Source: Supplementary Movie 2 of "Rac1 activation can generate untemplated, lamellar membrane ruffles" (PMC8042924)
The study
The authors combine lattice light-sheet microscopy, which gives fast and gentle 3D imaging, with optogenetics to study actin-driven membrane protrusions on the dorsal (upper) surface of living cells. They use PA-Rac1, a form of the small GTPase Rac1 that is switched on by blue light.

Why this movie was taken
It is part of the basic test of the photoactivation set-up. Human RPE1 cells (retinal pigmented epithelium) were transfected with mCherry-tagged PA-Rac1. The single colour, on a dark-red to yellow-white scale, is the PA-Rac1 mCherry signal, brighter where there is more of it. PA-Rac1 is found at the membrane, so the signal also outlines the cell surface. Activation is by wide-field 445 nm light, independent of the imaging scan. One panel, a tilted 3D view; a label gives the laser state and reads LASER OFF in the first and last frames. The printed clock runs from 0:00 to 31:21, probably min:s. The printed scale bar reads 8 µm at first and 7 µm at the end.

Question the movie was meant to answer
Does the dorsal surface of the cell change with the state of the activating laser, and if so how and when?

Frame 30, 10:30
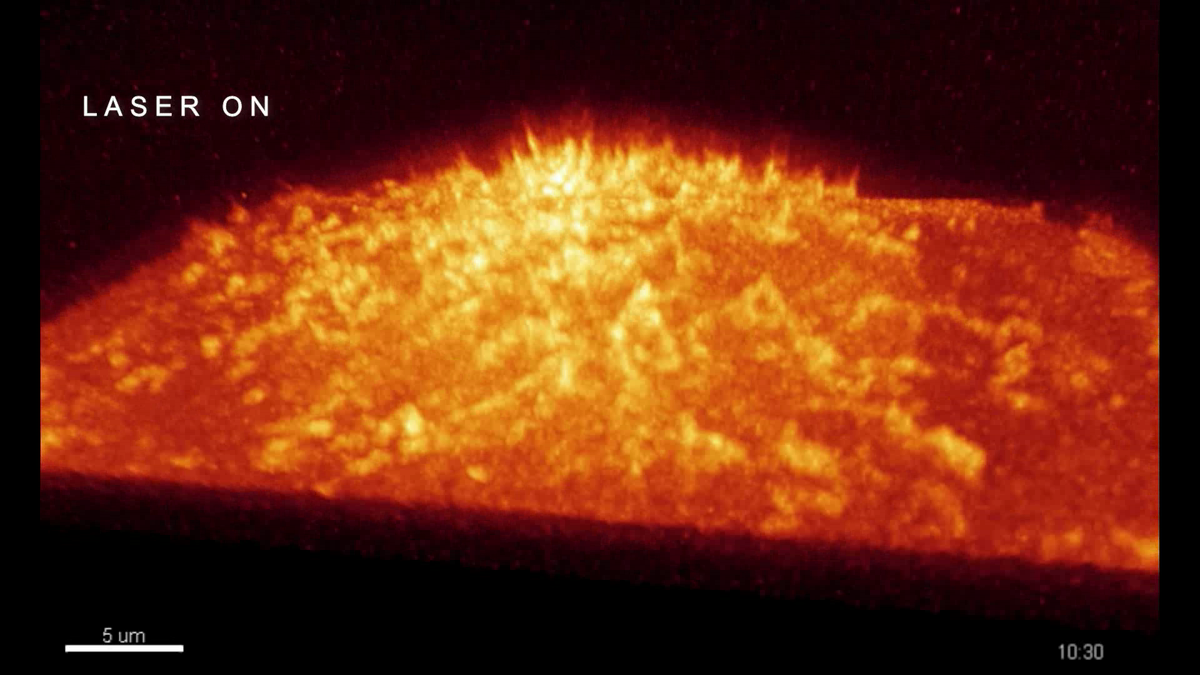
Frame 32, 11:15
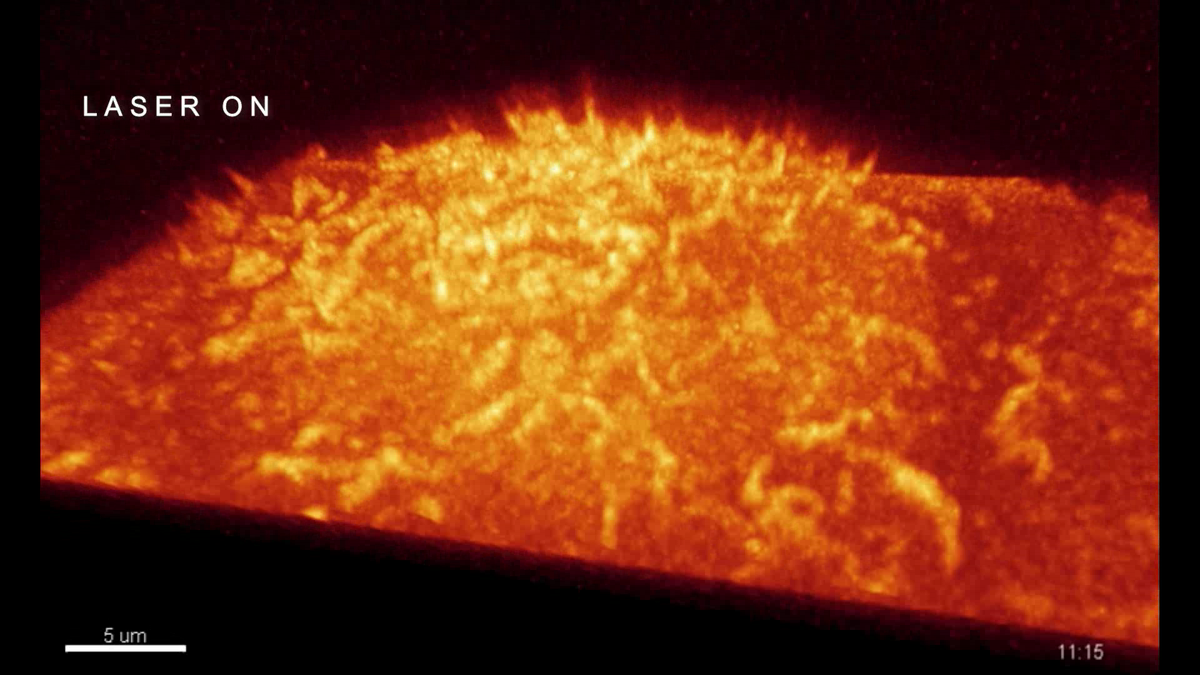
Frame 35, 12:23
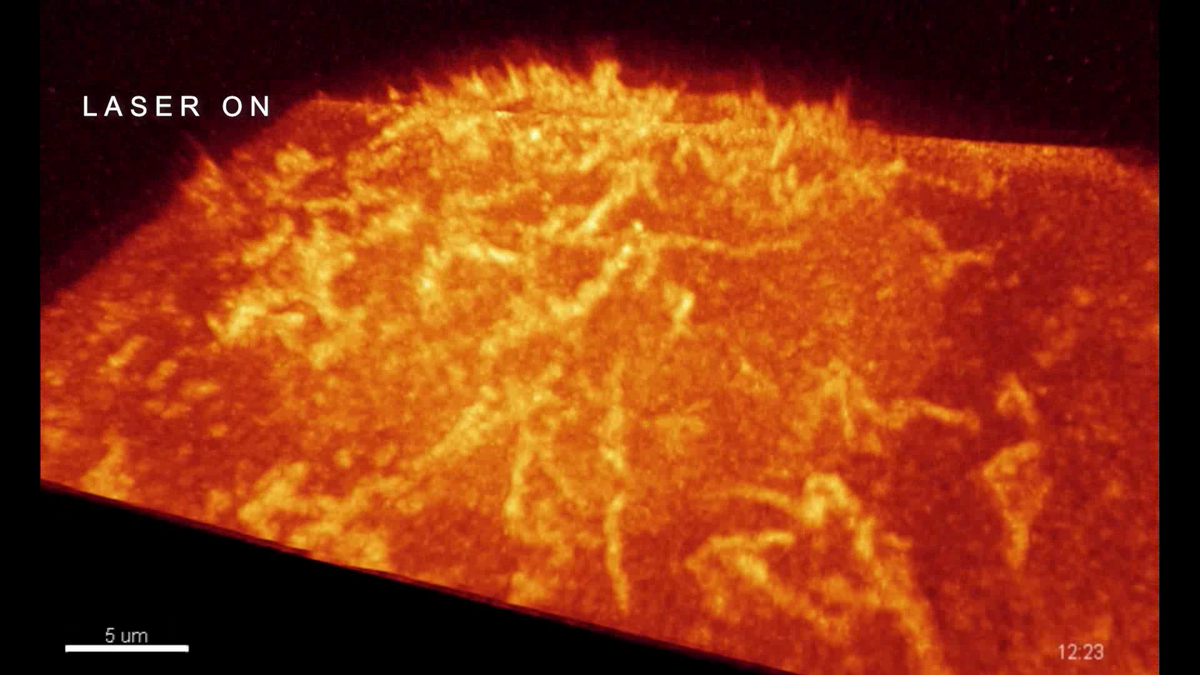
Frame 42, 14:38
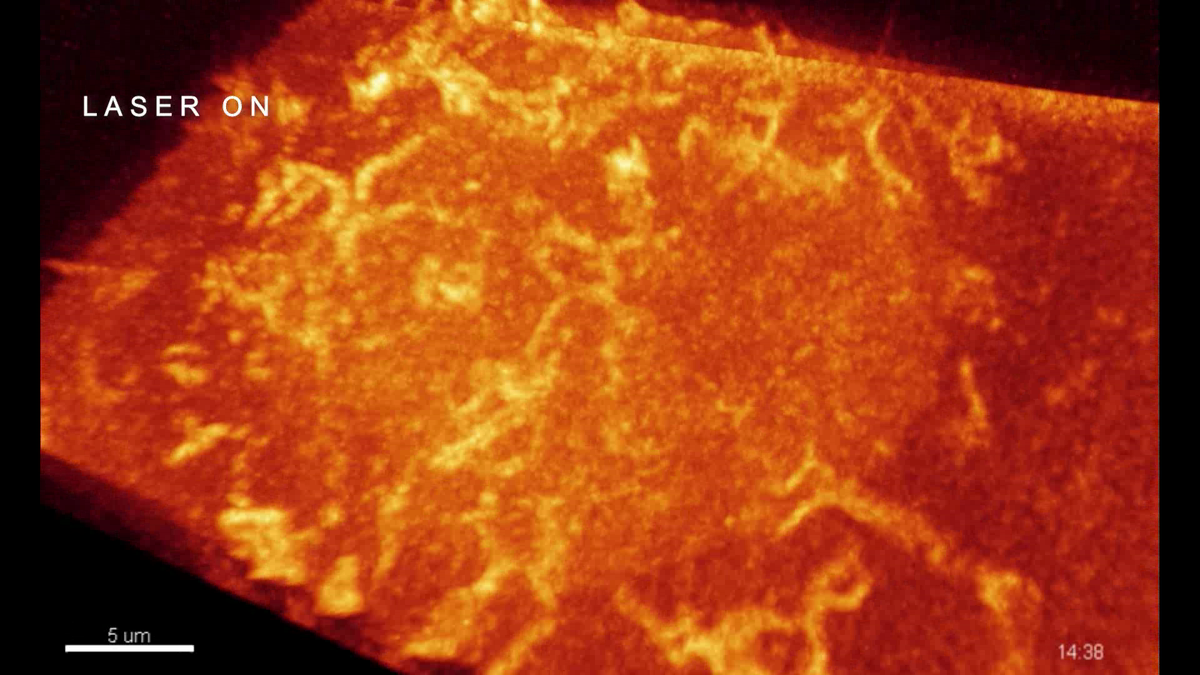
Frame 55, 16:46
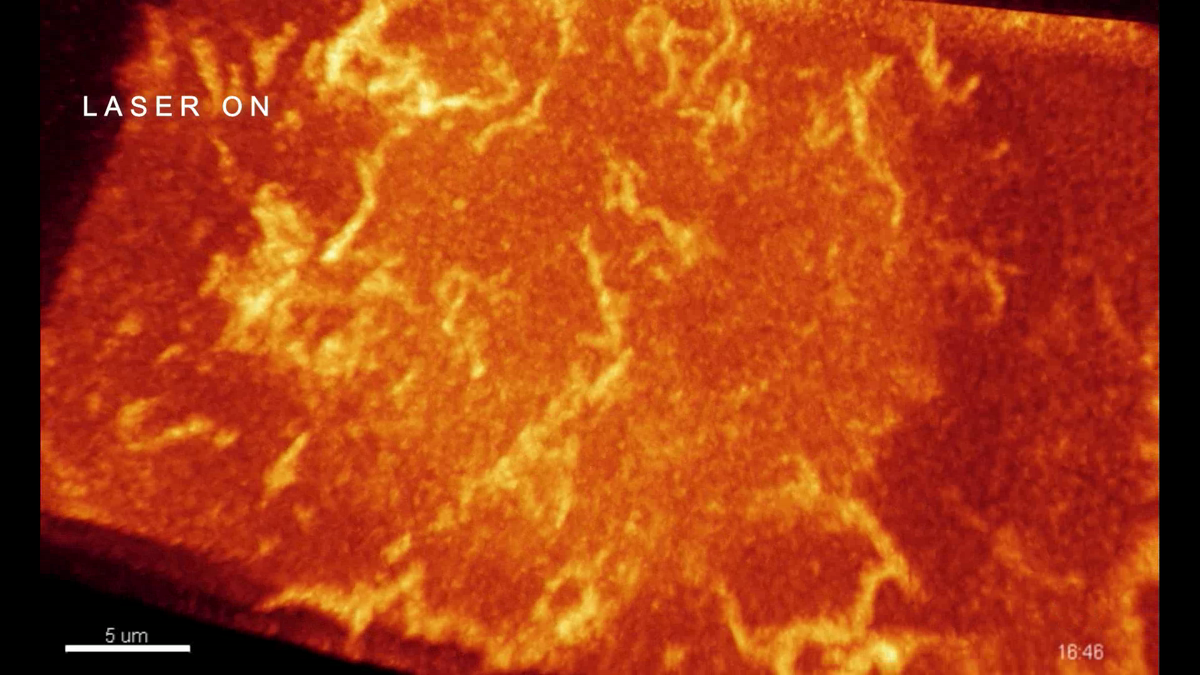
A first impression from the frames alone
Active Rac1 appears to erase the microvillus-like relief, which returns in the dark. Seen: short protrusions crowd the dome in the dark (0:00–8:59). Much of it is smooth between long folds from about 13:31 to 19:08, and small protrusions return from about 20:00. The reversal within one cell links smoothing to the light state more than to a fixed nucleus below. Established, from memory: Rac1 activation has been reported to collapse microvilli in T lymphocytes, in association with ERM dephosphorylation. Inference: this epithelial cell may do something similar, or ruffles may compete for Arp2/3, actin monomers or membrane. The two ideas differ in prediction: ERM loss would smooth membrane even far from ruffles, while competition would scale with ruffle mass. Fingers at the crest persisted at least to about 12:23, so the loss is not complete or immediate everywhere.

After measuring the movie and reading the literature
Light-activated Rac1 trades small protrusions for long folds
When blue light switches on Rac1, the carpet of tiny bumps and fingers on top of the cell gives way to a few long folds with bare membrane between them, and short protrusions return within minutes of darkness, which the source paper already states and shows in outline.

What is untested comes first: the cause. Nothing in this movie marks actin, ezrin or membrane tension, there is no unlit or GDP-locked control, and the one spatial test that I could run failed.

What is seen is solid. In the dark, the top of this RPE1 cell is covered with short fingers and small ridges. With the activating laser on, most of that carpet goes, leaving a few long folds with bare membrane between them; with the laser off, short relief largely returns. In a box on the right of the dome, raised features cover 16-18% of the surface in the dark, 3-5% under light and 13-14% once dark again; the area more than 1 µm from any feature goes from 3-6% to 39-48% and back to 7-15%. While the clock is stuck and only the view turns, that number moves just from 0.47 to 0.39, so the moving camera is not the cause. Relief returns while brightness stays well below its start, so bleaching is not either. It happens in 4 of 4 cells measured, in Movies 2, 3 and 5, though a first ON label in Movie 5 had no effect.

The word "erase" is only partly right. In 3 of 3 cells scored by ridge length, short ridges fall during light while long ones rise and total length stays near its starting value. In both Movie 3 cells this holds at all six thresholds for the fall in short ridges and the near-constant early total. Short ridges can be seen lengthening and joining. But there is true loss too: total length is down 8-26% at the peak in Movie 3, falls after switch-off in Movie 5, and drops by about two thirds in the Movie 2 box. So conversion and loss both occur, in proportions that differ between places.

ERM inactivation and competition with ruffles are not separated. Ruffle-poor patches also lose half their short ridges, which fits a cell-wide cause. I first took a patch correlation as support for competition; dark frames compared with dark frames give a stronger one, so it is withdrawn.

The finding is not new. The paper says that filopodia and small ruffles give way to sheet-like ruffles and that ruffles grow and merge, and Fig. 3a shows the return. Elsewhere, Rac1-linked microvilli loss is described in leukocytes, and in MDCK cells Rac1 activation gives microvilli loss with ruffling, with the monomer idea. What is left is a count, a regrowth time of about 3.4-4 min in two Movie 3 cells, and the early near-constant length, all from projected views of few cells.

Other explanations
None of rivals 1-2 has been tested directly.
1. ERM (ezrin) inactivation downstream of Rac1 collapses microvilli cell-wide. For: short ridges are also lost in ruffle-poor patches; Rac1-linked ERM dephosphorylation is described in leukocytes. Against: crest fingers persist minutes into light. About 30% as a contributor.
2. Competition for actin monomer, Arp2/3 or membrane. For: short falls as long rises, and G-actin consumption by ruffles is proposed in MDCK cells. Against: the spatial test failed. Both the patch correlation and the deeper loss in ruffle-rich patches (0.091 to 0.026) are confounded by a ridge leaving the short class when it joins a long one; the dark-dark null is as strong or stronger. About 40% as a contributor.
3. Camera tilt, zoom, bleaching or gain. Under 5%: Movie 3 repeats it with little camera motion and recovery comes with little recovery of brightness.
4. Blue-light damage rather than Rac1. About 5%: it reverses and comes with ruffling. Fig. 1d (discontinuous light) keeps filopodia and makes no ruffles; that argues for a dose threshold, not strictly against light damage.
5. Smooth area is only membrane over the nucleus. Under 5%: the same dome is crowded in the dark.

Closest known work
Nearest: PMC8042924 (source, opened). Same cells and same switch; states that filopodia decrease and ruffles grow and merge. Left as new: only a count of the short protrusions, their regrowth time and the ridge-length comparison.

PMC10018140 (opened, passages): MDCK/C2BBe1 epithelial cells in which Rac1 activation by a bacterial exchange factor gives microvilli loss together with ruffles, through villin-mediated F-actin depolymerization and G-actin consumption by ruffles. Same pairing in epithelium and same competition idea; differs in trigger, brush-border cell type and lack of on-off light control.

PMC7073024 (review, opened, passages): leukocyte microvilli breakdown through ERM dephosphorylation linked to Rac1; cites Nijhara et al. 2004, "Rac1 mediates collapse of microvilli on chemokine-activated T lymphocytes" (not opened). Same direction, different cell type.

PMC6704121 (abstract only): Arp2/3-dependent microridges in zebrafish epidermis. PMC7882613 (abstract only): Arp3 loss increases filopodia.

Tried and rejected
- Patch correlation of short loss with long gain (Spearman -0.53): rejected, because the dark-dark null is -0.70.
- Deeper short-ridge loss in ruffle-rich patches as evidence for competition: rejected for the same class-transfer reason.
- Texture SD over whole patches in Movie 3: poor readout, because long folds raise it while short ones vanish; replaced by length classes.
- Automatic whole-dome mask in Movie 2: cuts different areas in different views and picks up noise; replaced by boxes.
- Threshold 0.15 in Movie 2: same conclusion, noisier, and recovery less complete.
- Movie 5: counts 23 to 13 per 100 µm² in frames 15-23, back to 21-23 by frames 39-43, but total length falls to 0.225 after switch-off; no change with the first ON label; the script stopped on a missing label after frame 43.
- Movies 8 and 10 cannot test it: Movie 8 (PMA) shows no on/off label in frames viewed, Movie 10 is a narrow view of one edge.
- Searches gave no paper with the same light-reversible measurement.

